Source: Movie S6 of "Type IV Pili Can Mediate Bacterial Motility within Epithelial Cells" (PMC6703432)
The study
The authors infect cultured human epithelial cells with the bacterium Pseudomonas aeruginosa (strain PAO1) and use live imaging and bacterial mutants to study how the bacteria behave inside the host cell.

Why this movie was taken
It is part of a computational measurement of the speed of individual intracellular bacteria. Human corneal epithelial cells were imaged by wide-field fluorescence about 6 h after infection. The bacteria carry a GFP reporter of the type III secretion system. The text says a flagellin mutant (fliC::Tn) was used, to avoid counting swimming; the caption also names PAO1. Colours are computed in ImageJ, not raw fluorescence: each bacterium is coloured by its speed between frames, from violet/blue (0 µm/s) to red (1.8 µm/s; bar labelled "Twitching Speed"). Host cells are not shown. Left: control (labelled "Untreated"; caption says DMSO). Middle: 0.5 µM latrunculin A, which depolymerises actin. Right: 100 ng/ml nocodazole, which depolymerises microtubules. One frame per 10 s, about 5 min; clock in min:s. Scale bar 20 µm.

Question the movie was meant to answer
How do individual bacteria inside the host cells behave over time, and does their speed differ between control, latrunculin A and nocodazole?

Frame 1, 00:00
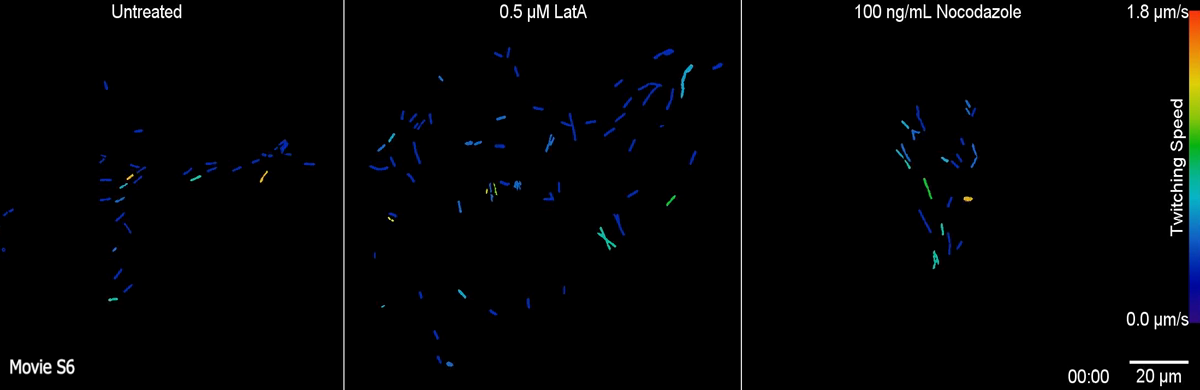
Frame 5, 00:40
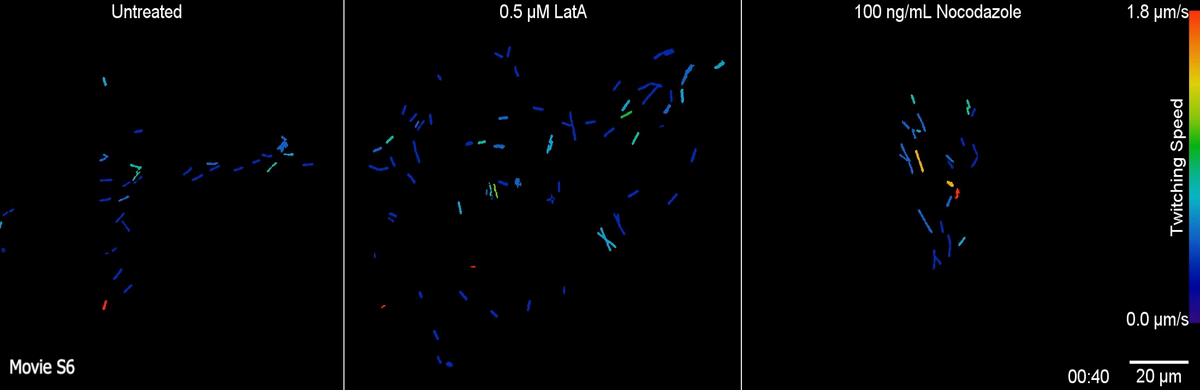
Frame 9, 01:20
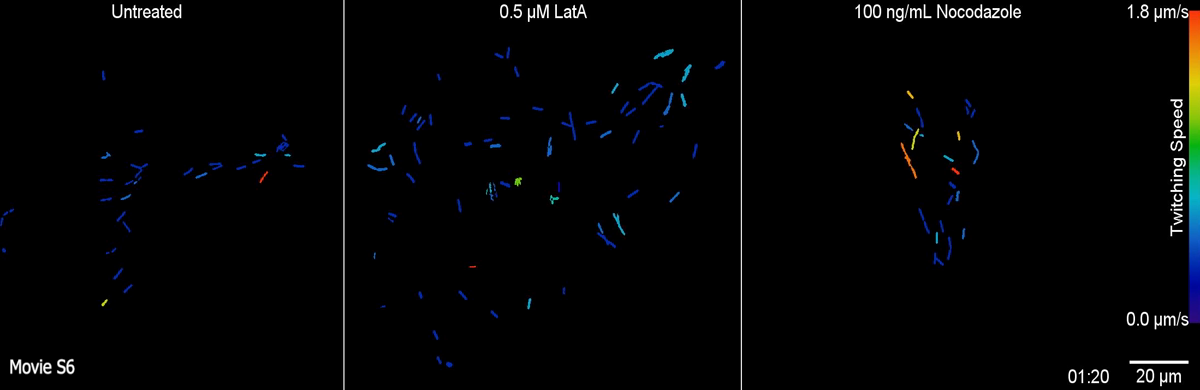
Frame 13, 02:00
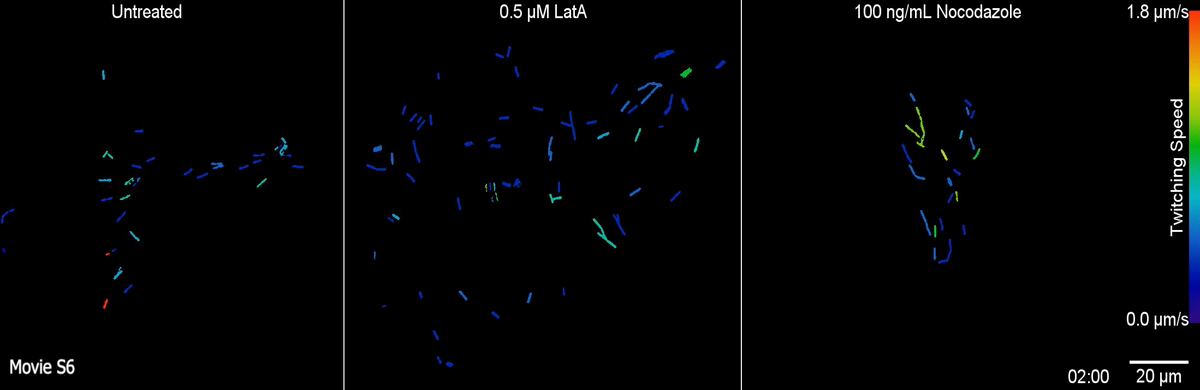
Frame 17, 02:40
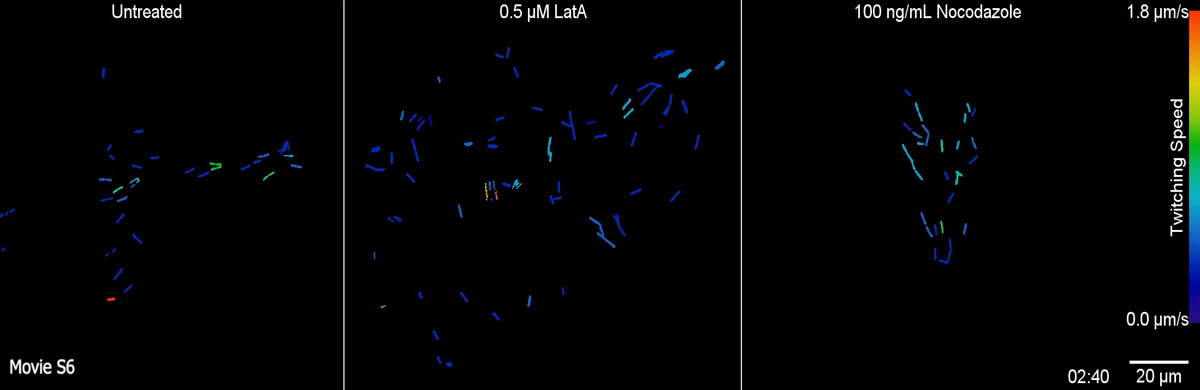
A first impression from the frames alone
Coded speeds numerically resemble micrometres per frame, not micrometres per second. A right-edge nocodazole rod steps about 4 µm between frames 17 and 18 and is coded at the maximum. Its next step, about 1 µm, is coded in the middle of the scale (near 1), and when it then stops it is coded near zero. The long travelling rod shows a similar rough match, with steps of 1-2.3 µm coded from mid-scale to maximum. At 10 s per frame these steps are only 0.1-0.4 µm/s. The notes call the coding 'several times too high'. A missing division by the 10 s interval, saturating at 1.8, would explain that better than random error. The match is by eye, and merged shapes do not follow it. If true, it affects the absolute speeds and any comparison with surface twitching, though not the ranking of conditions.

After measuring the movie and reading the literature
Movie speed legend is about tenfold too high
The colours in this movie show roughly how many micrometres each bacterium moved between pictures labelled as 10 seconds apart, but the legend calls them micrometres per second, so the labelled speeds are about ten times too fast, while the paper's own graph has the plausible scale.

First, what could not be tested: the raw images, acquisition metadata and authors' macro were unavailable, so how the error arose is unknown. The result covers one movie.

Pseudomonas aeruginosa inside corneal cells was reported to creep at hundredths of a micrometre per second. Movie S6 colours each bacterium by 'twitching speed' on a bar running to 1.8 µm/s. The first reader suspected that the bar really shows micrometres moved per frame. The pixels support that.

I recovered the coded number from each rod's hue and recomputed displacement by the authors' stated rule, the furthest distance of a rod from the previous frame's mask. Of 644 mid-scale rod-frames, 628 have a code within twofold of micrometres per frame and none has a ratio below 0.2; a true legend predicts 0.1. The median ratio is 0.955, or 0.86 when rods are chosen by displacement instead. All three conditions agree (0.92-0.98). The relation is nearly lost when rods are compared with an unrelated frame, so the test can fail. All 35 clipped rod-frames moved at least 2 µm. The right-edge rod moved 3.8 µm coded at maximum, then 1.09 µm coded 1.15, then stopped and was coded 0.34, a jitter floor rather than zero.

Against an exact match: regression slopes are 0.52-0.79 with positive intercepts, and 7 of 56 steps above 2 µm carry floor colours for an untested reason. So the code is about, not exactly, micrometres per frame. The downsampled movie may explain part of this; that is inference.

Clock, caption and Methods all give 10 s per frame, and rods measure 3.8 µm by the scale bar. Speeds are therefore about a tenth of those labelled. Fig. 2E already sits on that scale: 0.018-0.165 µm/s, with 12 of 14 eye-read box values near multiples of 0.0184, which I infer to be one pixel per 10 s. The text also says bacteria appeared stationary in real time. Figs 1, S1, S2 and S3 do not show speed.

The cause may be a missing division or a misplaced decimal; they look identical. A false clock is unlikely but not excluded. The reported medians in Fig. 2E do not appear affected, so the reader's worry applies only to numbers read off the movie. After correction the nocodazole panel is still fastest, opposite to Fig. 2E's medians, so one displayed field should not rank treatments. This is a presentation error with no new biology; the nearest opened paper is the source itself.

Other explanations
1. Label typo (0.18 written 1.8) on correctly divided data: numerically identical to a missing division; the movie cannot separate them. Both are included in the 93%, and both need the same correction.

2. Raw data taken at about 1 s, so the legend is right and the clock wrong. Against: clock, caption and Methods all give 10 s for about 5 min, and the Fig. 2E quantum fits 10 s with a plausible pixel (inference). Not excluded by metadata. About 4%.

3. Scale bar wrong tenfold. Against: compact rods measure 3.8 µm (174 horizontal, 343 vertical), normal for this species (established knowledge). The cross-check in S4/S5 failed for too few rods. Under 1%.

4. Colours are mostly tracking error. Against: the code is reproduced by the published rule and lost with unrelated frames. For: 7 of 56 large steps carry floor codes. This could affect individual events, not the units. About 1%.

5. Colour stores pixels or a relative value scaled for display. Even levels fit this; it changes the wording, not the roughly tenfold mismatch with the label.

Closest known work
Nearest: PMC6703432 (source, opened). Fig. 2E has the same measure at the tenfold lower scale; what is left is only that the movie legend disagrees with it.

PMC5440049 (opened): same group, 10 s intervals for 300 s on twitching medium; mean 1.16 µm/min (0.019 µm/s) in PBS. Same frame timing, but extracellular, and speeds far below 1.8 µm/s.
PMC8291582 (opened): mean surface speeds about 5-13 nm/s at 2 min sampling; sampling differs, so order of magnitude only.
PMC9765609 (opened): later paper of the group; nothing on this legend in the passages returned.
PMC4263163, PMC5385500 (abstract openings only): surface pilus motility; do not bear on the legend.

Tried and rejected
A first pass matched RGB direction with an imprecise bar: least-squares slope 0.24 (previous frame), pulled down by large-distance outliers; replaced by hue matching and medians or Theil-Sen. The next frame's displacement predicts the code less well, so colour refers to the previous step. Selecting on displacement rather than code lowered the ratio from 0.955 to 0.86, so the narrow interval around 0.955 depends on selection. S4/S5 rod lengths as a scale check gave too few rods (4-21) and varied; unused. Repeated frames excluded: 29 of 29 consecutive pairs differ. The earlier suggestion that low-coded large steps are mask drop-out was not tested and is withdrawn as an explanation (a check only lists them).

